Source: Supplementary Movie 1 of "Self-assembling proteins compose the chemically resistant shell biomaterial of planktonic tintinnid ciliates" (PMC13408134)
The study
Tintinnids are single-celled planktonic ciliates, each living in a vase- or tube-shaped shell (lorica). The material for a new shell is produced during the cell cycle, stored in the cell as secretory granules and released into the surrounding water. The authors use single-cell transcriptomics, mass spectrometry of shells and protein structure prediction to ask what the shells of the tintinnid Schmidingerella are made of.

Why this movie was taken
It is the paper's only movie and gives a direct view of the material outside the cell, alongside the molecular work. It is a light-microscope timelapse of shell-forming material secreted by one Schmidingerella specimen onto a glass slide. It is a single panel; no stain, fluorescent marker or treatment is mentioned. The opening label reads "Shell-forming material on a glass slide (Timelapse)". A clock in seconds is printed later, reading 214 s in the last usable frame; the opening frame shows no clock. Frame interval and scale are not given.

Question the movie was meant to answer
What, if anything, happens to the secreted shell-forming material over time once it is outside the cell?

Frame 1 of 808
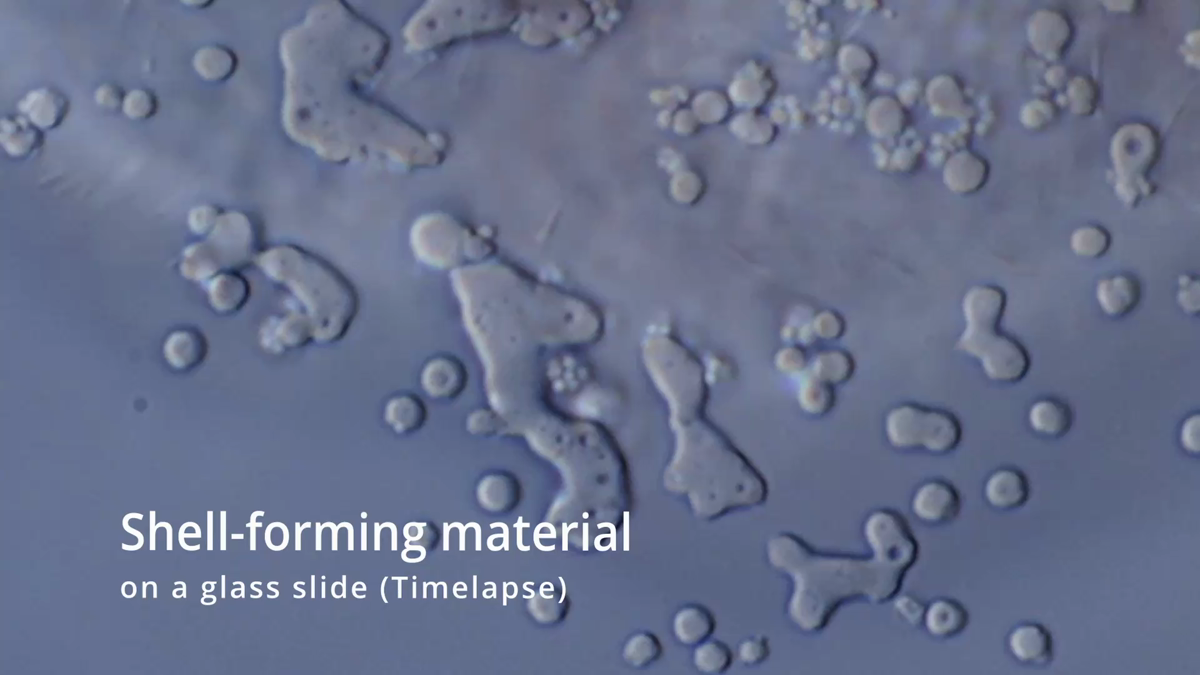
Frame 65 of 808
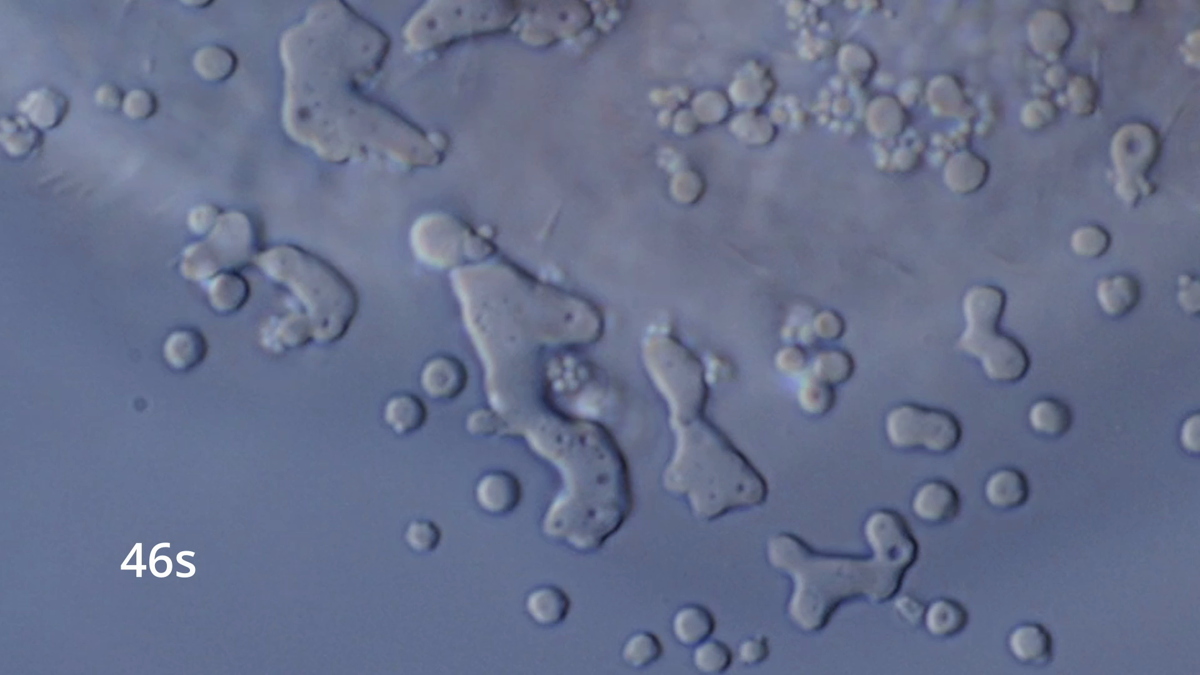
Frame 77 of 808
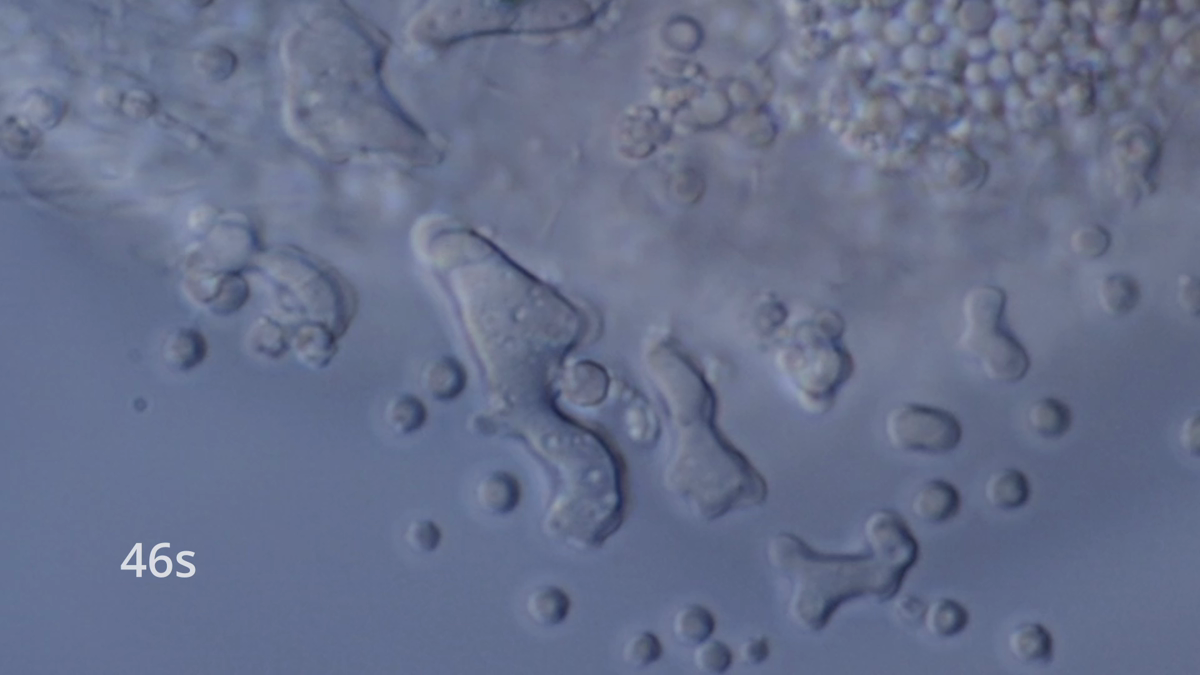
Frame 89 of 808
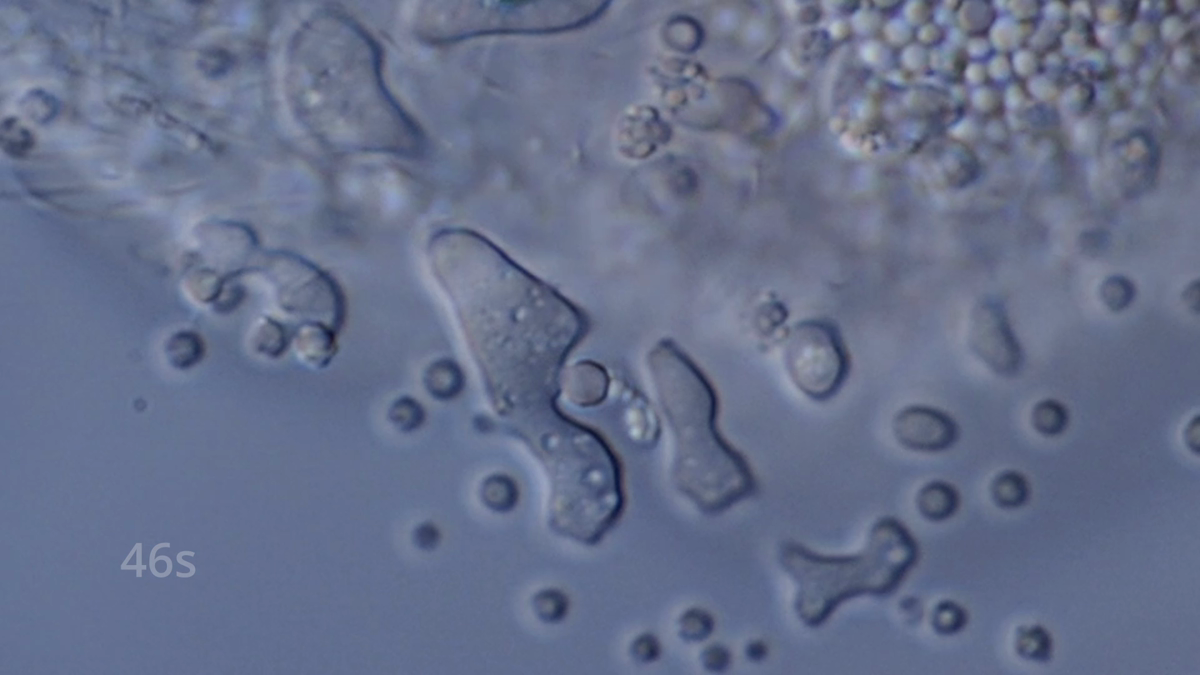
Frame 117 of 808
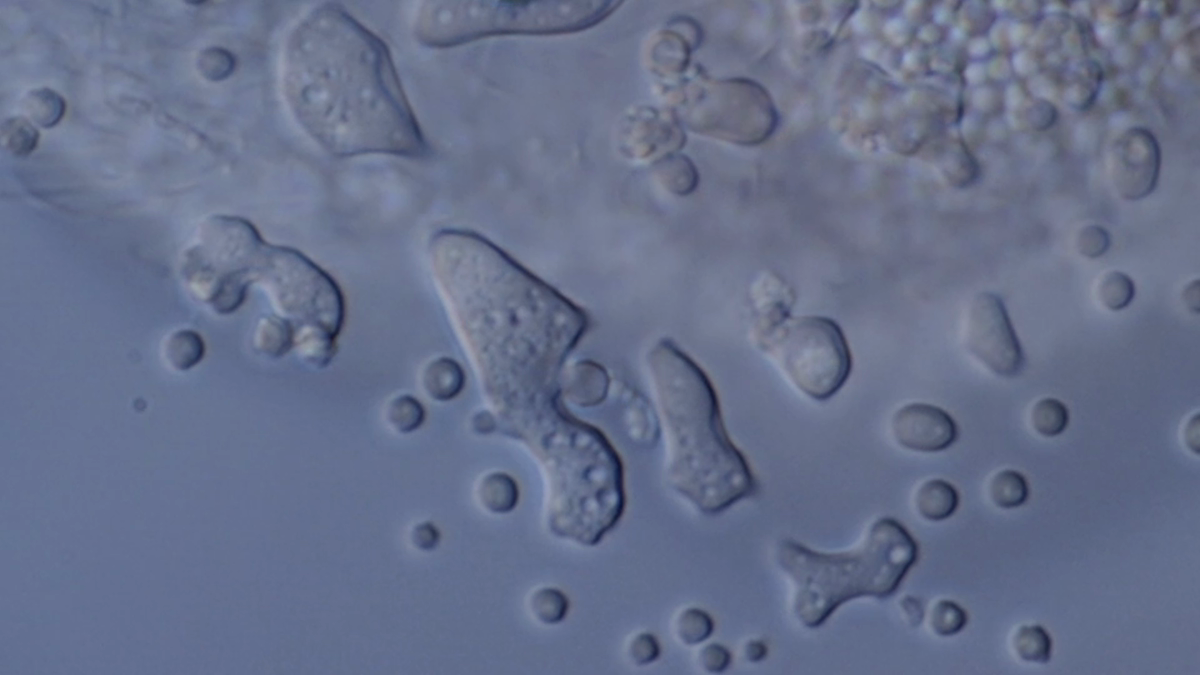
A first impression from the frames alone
A body that starts with one cavity keeps one cavity and does not turn into dense foam. Seen: a body at the far right edge already has a single central hollow in the first state. It rounds from a teardrop to an oval and ends with one obvious hollow. The capsule-like body, which is no larger and had no obvious cavity at 46 s, becomes multi-chambered. The upper cluster, which closed around one large cavity, also stayed nearly clear while older sheets foamed, and its small pits came late. Inference: an existing large cavity may collect the water or separating dilute phase and suppress new chambers nearby, as a sink would. If so, trapped water during merging could set the final wall texture. The notes treat the trapped cavity only as an exception and do not ask whether it inhibits others. Later merging or different granule content are alternatives.

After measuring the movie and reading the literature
Early hollow does not keep shell material clear
Four of the five blobs of tintinnid shell material that had an early large hollow, including the one singled out, went on to gain more hollows, so this single movie gives no good evidence that a hollow blocks new ones, though a weak effect cannot be excluded.

Tintinnid ciliates secrete granules that merge, swell and turn foamy, giving the chambered wall of the shell. The first reader saw a ring-like body that began with one hollow and seemed never to foam, and suggested that a hollow drains fluid and blocks new chambers.

Part of this is visible. The ring has one hollow from the start and one dominant hollow at the end, while a capsule of no larger area becomes multi-chambered. But the ring does not keep only one: a second pit appears at about frame 311, with smaller companions by 627. Of five bodies with an early hollow, four gained more pits. The left sheet and the bone-shaped body foamed densely beside theirs. The fifth, a small disc, kept a single hollow at least to frame 627.

Is the ring late because of its hollow? Among 14 scored discs without one, 6 pitted earlier, 1 at the same frame and 7 later, so its timing is ordinary. Some evidence points the other way. The capsule, the only size match, pitted at 167, and new pits in the upper cluster began at 367, later than in the adjacent sheet without a large cavity (185), though the cluster was rougher by 463.

Near the cavity rim, pits are not significantly scarce in any of three bodies. The counts lean low in 8 of 8 pooled frames, but these re-count the same pits, and the lean falls to 4 of 8 when the band starts 6 px from the rim to allow for pit width. The test would usually have caught 75% suppression but not 25%. A weak effect is therefore open.

What is seen is late pitting, wide variation between bodies and no significant clear zone. What causes the variation is untested. Recent merging or region does not explain it well: one disc already single at the start pitted late, and the late-merging capsule pitted early. Focus, thickness and granule content remain possible. The movie is one specimen, without depth or dye, and probably a series of dissolves between stills.

The source paper describes fusion, swelling and chambers, in Figs 1 and 2 and the supplement, but not inhibition. The same group's earlier paper already reports that fused granules expand and that isolated ones form only a minute chamber. Work on RNA condensates shows more voids in larger bodies and states that voids affect each other. Little is left as new.

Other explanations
1. Sink: a large cavity drains dilute phase and inhibits pits. For: ring hollow stays dominant, B4 keeps one hollow, upper cluster pits late, near-rim counts lean low. Against: left and bone-shaped bodies foam to the rim; ring and upper cluster foam in the end; lean disappears when the band starts 6 px out. Strong effect about 10%; suppression of half or less is not excluded.
2. Geometry: the hollow fills the space in the ring. For: pits form in the one roomy area. Against: does not explain delay. About 60% as a contributor.
3. Focus, contrast or thickness hides early pits. For: refocusing at frames 77-129, blurred background. Against: outline sharpness is similar in bodies with and without pits (ring 13-18, upper-right sheet 8-15, late disc L4 14-22, early disc C1 16-22). About 20%.
4. Regional age or merging history. Against: counter-cases in a check. About 20% as the main cause.
5. Different granule content. Untestable here, about 15%.
Contributors overlap, so these need not add to 100%.

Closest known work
Nearest: PMC12235346 (opened; text only, figure and video not seen). Same authors and genus. Its Fig. 9 timeline has a 46 s panel and may be the same recording (inference). It reports minute chambers that form after merging and expand to foam, that only fused granules expand distinctly, that some isolated granules form only a minute chamber, and suggests seawater enters. Differs: no early-hollow test. Left as new: only the small test here, with a null result.
PMC9908939 (opened): larger condensates form more trapped droplets. Same size trend; differs in RNA/PEG and cooling.
PMC13159163 (opened): larger condensates form more voids, and each void affects further voids through the concentration field. Same idea as the sink; there stated, not measured, in RNA condensates.
PMC10275875 (opened): vacuoles growing and popping in DNA droplets; no inhibition in passages read.
PMC11853588 (opened): at least 4.5-fold swelling; no chamber counts in passages read.

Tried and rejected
Local age or merging as the cause of the ring's delay: proposed in the first version of this report, rejected after scoring more discs. "Upper cluster foams no later than its neighbour": rejected, since new pits start later there once earlier pits are left out. First pit count: false pits on the outline and a misplaced capsule outline; used only to show that the detector marks visible pits. Pit position inside the ring was not tested, as it has too few pits. Loading all frames at once failed. Searches on void inhibition gave nothing closer than the papers named.

